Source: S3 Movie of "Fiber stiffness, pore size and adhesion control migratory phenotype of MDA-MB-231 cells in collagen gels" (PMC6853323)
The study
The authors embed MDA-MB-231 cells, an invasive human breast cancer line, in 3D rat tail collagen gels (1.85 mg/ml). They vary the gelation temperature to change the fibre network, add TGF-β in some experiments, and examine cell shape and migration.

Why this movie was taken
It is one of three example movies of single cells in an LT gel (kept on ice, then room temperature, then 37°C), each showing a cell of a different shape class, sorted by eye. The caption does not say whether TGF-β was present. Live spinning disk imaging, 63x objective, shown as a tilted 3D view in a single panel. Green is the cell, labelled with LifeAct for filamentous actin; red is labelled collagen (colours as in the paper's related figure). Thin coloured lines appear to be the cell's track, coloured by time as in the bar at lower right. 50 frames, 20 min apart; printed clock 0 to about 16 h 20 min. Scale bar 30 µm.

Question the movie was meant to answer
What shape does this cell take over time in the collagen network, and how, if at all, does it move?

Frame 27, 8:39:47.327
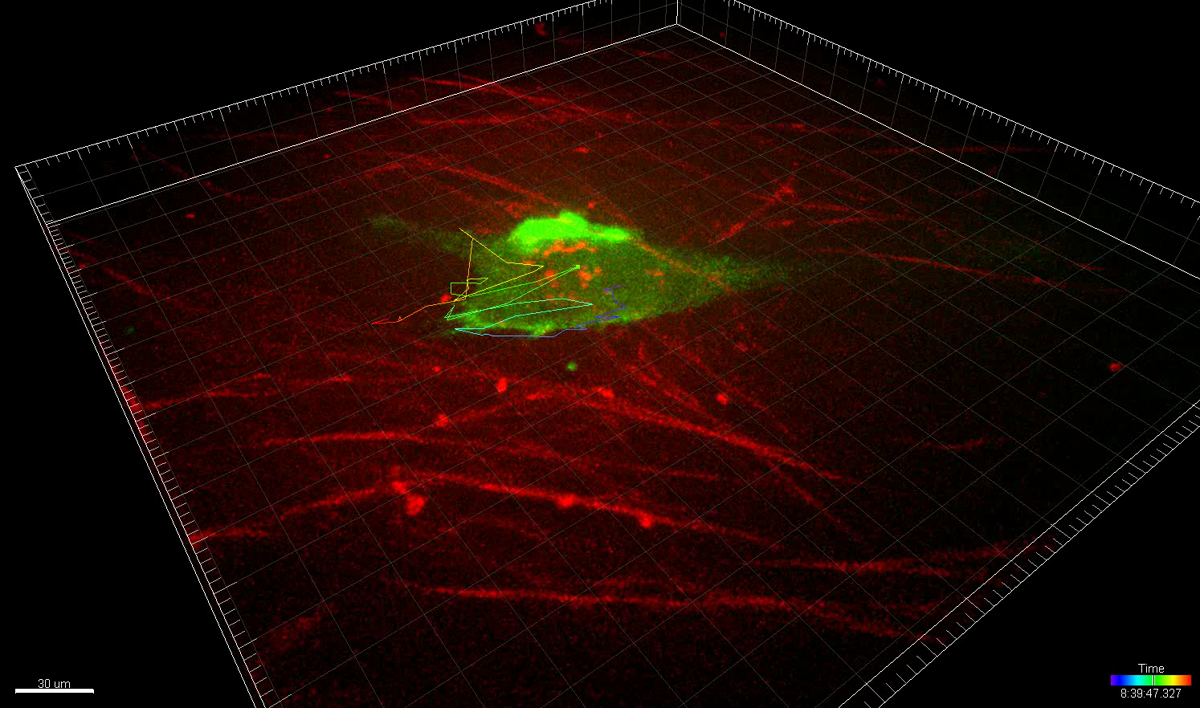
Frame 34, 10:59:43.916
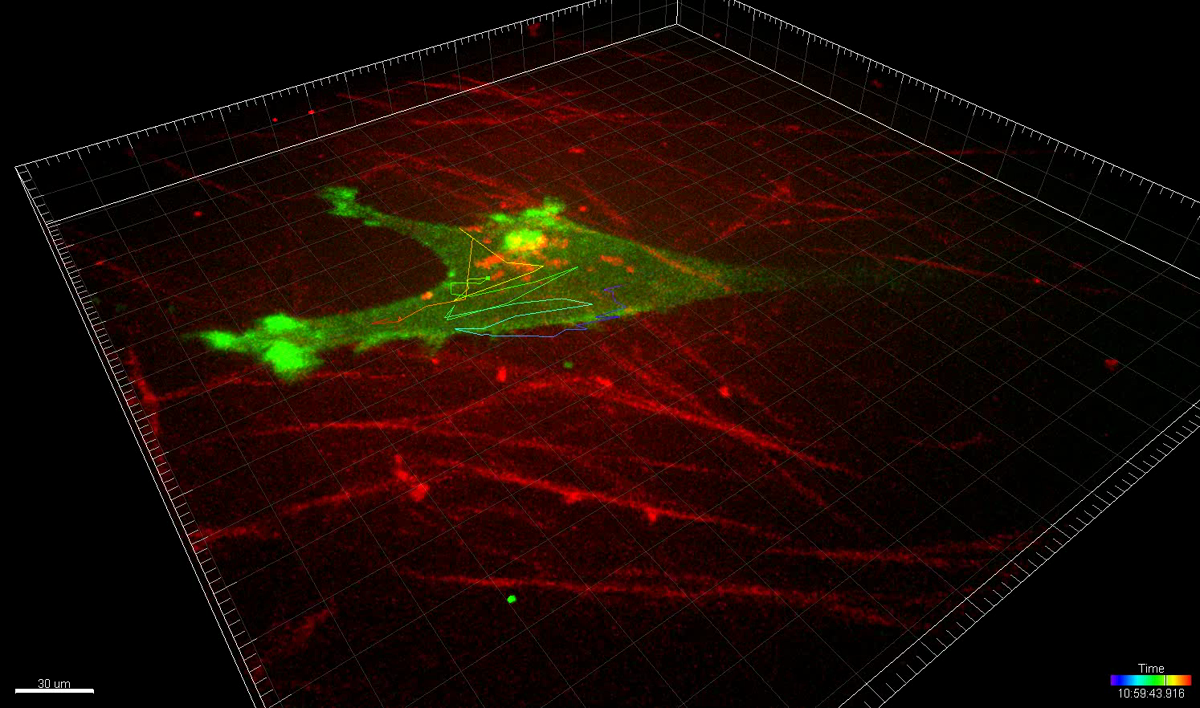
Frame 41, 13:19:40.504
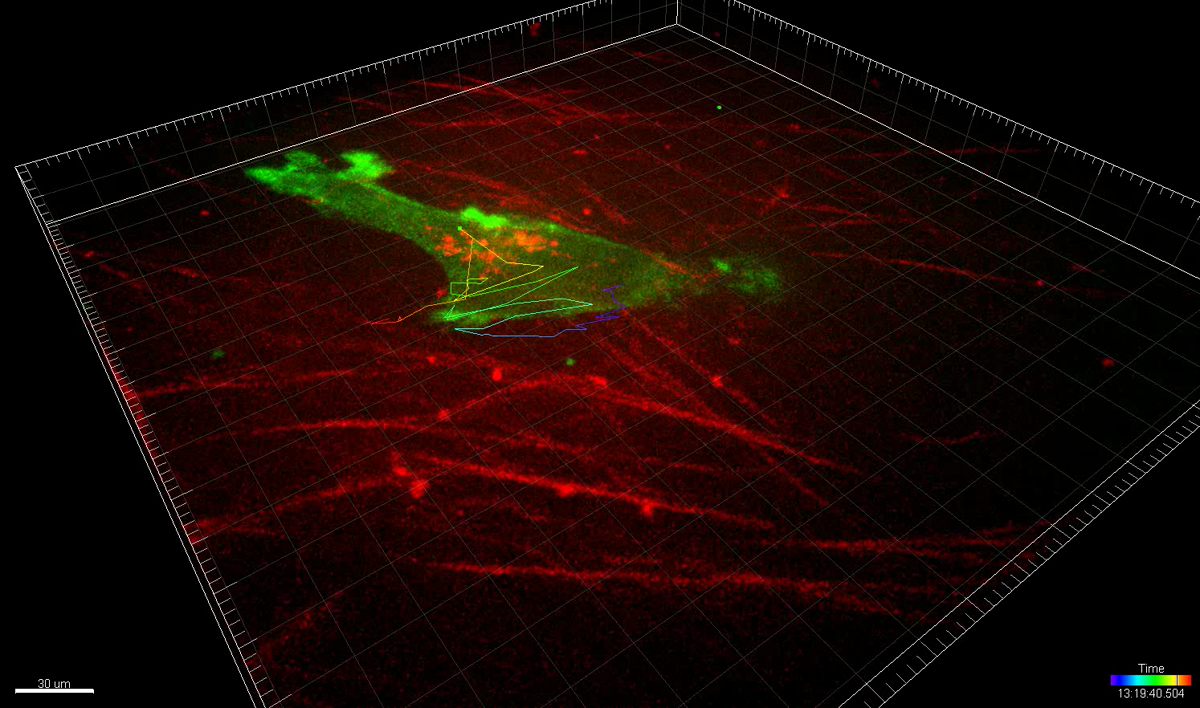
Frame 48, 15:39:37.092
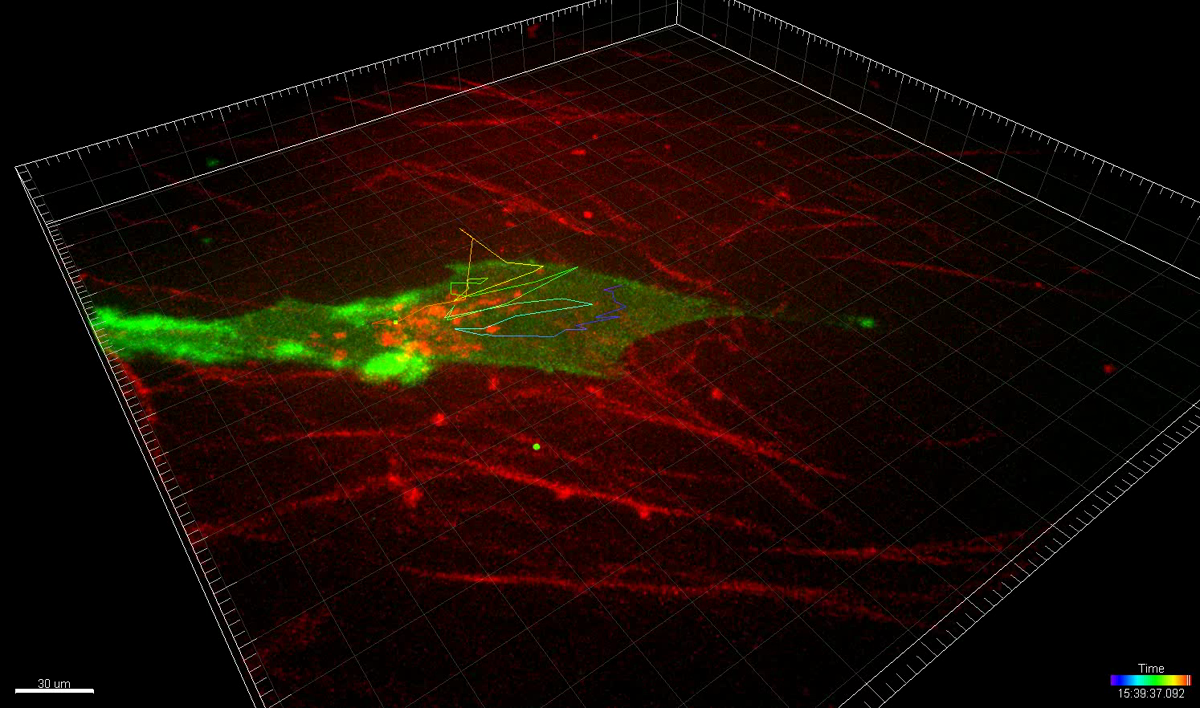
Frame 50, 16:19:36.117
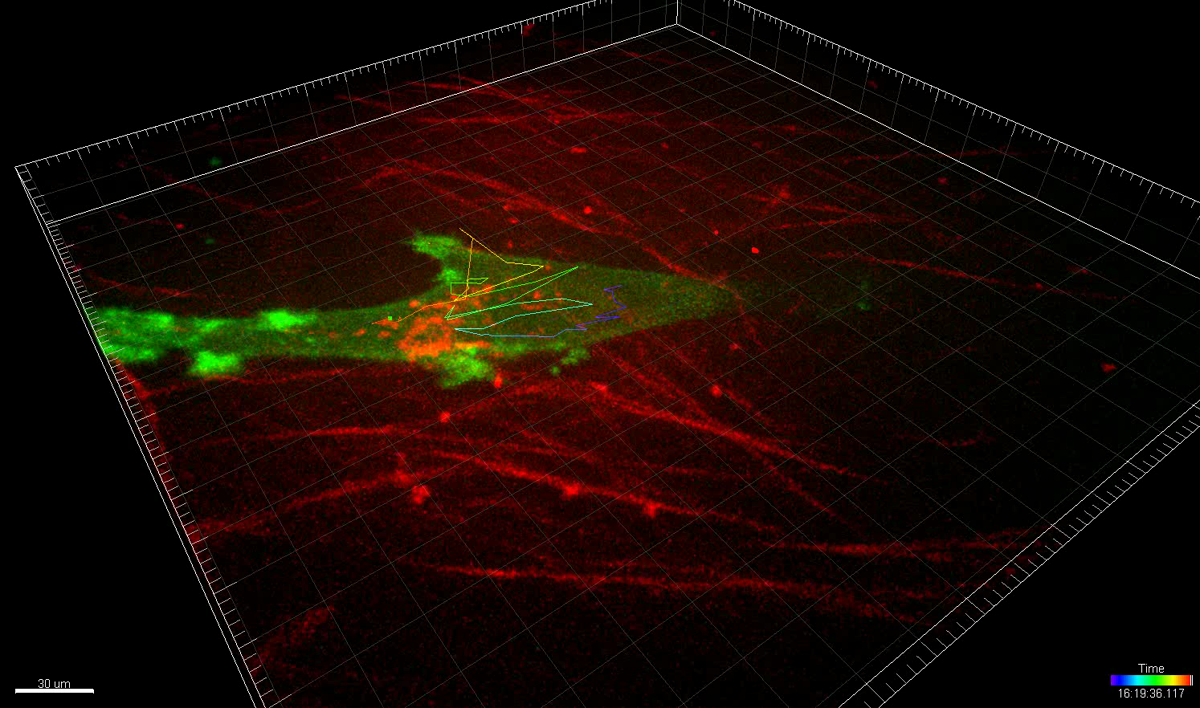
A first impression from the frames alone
Two neighbouring arms seesaw, one growing as the other shortens. Seen: the neighbour is short when the main arm is long (9:40, 12:00, 14:40) and is extended when the main arm is partly or fully withdrawn (11:00, 12:40-13:20). Exceptions are about 7:40-8:00 and 16:20, when both are out together. Inference: the arms may compete for a limited pool (Rac activity, actin, membrane), or tension through the shared concave edge may let one arm pull the other in. The mechanical and chemical versions predict different lags between one arm's release and the other's growth.

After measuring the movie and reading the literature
Two arms of one cancer cell seesaw
In one breast cancer cell in a collagen gel, two neighbouring arms lengthened and shortened in opposition for about eight hours, much like a seesaw already reported for other cell types crawling on branched tracks.

The cause of this seesaw could not be tested: frames are 20 minutes apart, nothing was perturbed, and only one cell has a suitable pair of arms. What follows is about that cell.

A cancer cell in collagen often puts out several arms, and which one wins decides where it goes. The first reader saw two arms alternate, and that is there. I outlined the cell in every frame and measured each arm's reach. From 8:40 to the end the reaches are strongly opposed (Spearman -0.89, 24 frames), over about three exchanges. Because the window was chosen by eye, I let scrambled series choose their own best window too; 0 of 600 matched. All 4 large main-arm retractions went with neighbour growth, and 6 of 8 large extensions with neighbour loss. The clearest exchange runs from 12:00 to 14:40.

The limits are substantial. Over the whole movie the relation is weak (-0.18), and in frames 6-26 it is positive. Of 16 large neighbour moves in the window, 7 came with the main arm nearly still, three of them while its tip was cut off by the volume edge. Higher thresholds weaken the value to -0.61. Both arms are out together at 7:40-8:00, 11:20 and 16:20. The body swings towards whichever arm is out and accounts for part of the effect: measured from the notch between the arms it stays at -0.89, but from the body core it falls to -0.57, and correcting the last 12 frames for position and time leaves -0.42. Uncut frames alone give -0.71.

My reading, an inference, is that the arms are rival fronts coupled by tension or shared polarity. In one event the neighbour keeps growing for three frames with the main arm already short, more than recoil alone would suggest. Competition for actin is not shown: bright patches are only weakly opposed. The main arm tends to change first, but the interval includes zero. The rear tail does not take part.

The paper's other two movies have no arm pair. Its text and Figs 1-4 and S3 do not measure arms; it says only that pseudopods probe directions. The behaviour is named in print as 'seesaw oscillations' of endothelial cells and macrophages on patterned networks (PMC12757058), and coupled rival fronts are known in neutrophils (PMC10150694). What remains new is one cancer cell doing something similar in unpatterned 3D collagen.

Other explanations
1) Body shift or rotation between arms makes the opposition. For: whole upper outline anticorrelates and lower outline correlates with main reach; core-centred value drops to -0.57; partial only -0.42 in frames 39-50. Against: notch-based -0.89; arms visibly vanish and regrow. About 20% as main cause; certainly contributes.
2) Chance opposition of two independent arms. For: about three exchanges in one cell, opposite sign earlier, 7 of 16 neighbour moves without a main move. Against: 0 of 600 surrogates after window correction, though these assume stationary series. About 15%.
3) Imaging or display. For: strong fading (pixels >200 fall 31,591 to 2,581), main arm cut at the volume edge, loss in depth possible, weaker at high threshold. Against: sign holds at three thresholds and in uncensored frames; sampled drift at most about 18 px; no repeated frames. About 5%.

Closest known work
Nearest, opened: PMC12757058 (Sci Adv 2026), HUVECs and macrophages on adhesive hexagonal networks: 'seesaw oscillations' of actin activity at tips of competing arms, with a model. It cites Ron et al., Nat Phys 2024, on Y-junctions (not opened). Same: arms of one mesenchymal cell alternate. Different: patterned tracks, endothelial and immune cells, tip-actin area. Left as new: one cancer cell in unpatterned 3D collagen, with opposed arm length over about three exchanges; its tip actin did not clearly seesaw.
PMC10150694 (opened): split neutrophil fronts in channels compete through mechanical stretching until one retracts; no repeated reversal in the passages read.
PMC5893312 (passages opened): branched protrusions of HT1080 in 3D collagen, counts and branching; no pairwise opposition in the passages read.
PMC4900667 (abstract only): membrane tension as long-range inhibitor in neutrophils.
PMC7265309 (abstract only): microtubule-controlled retraction of competing protrusions in dendritic cells.

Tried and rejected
Limited actin by bright-patch area: weak, not significant. Constant projected area: not seen, area rises with main reach (rho 0.52), in a fading 2D projection. Opposition with the rear tail: none (vs main -0.26, p 0.18; vs neighbour 0.08). Lead-lag: interval includes zero. Whole-movie opposition: not supported (-0.18; notch-based -0.42). Checks (no output) and 30 (syntax error) failed and were replaced by 16 and 33.

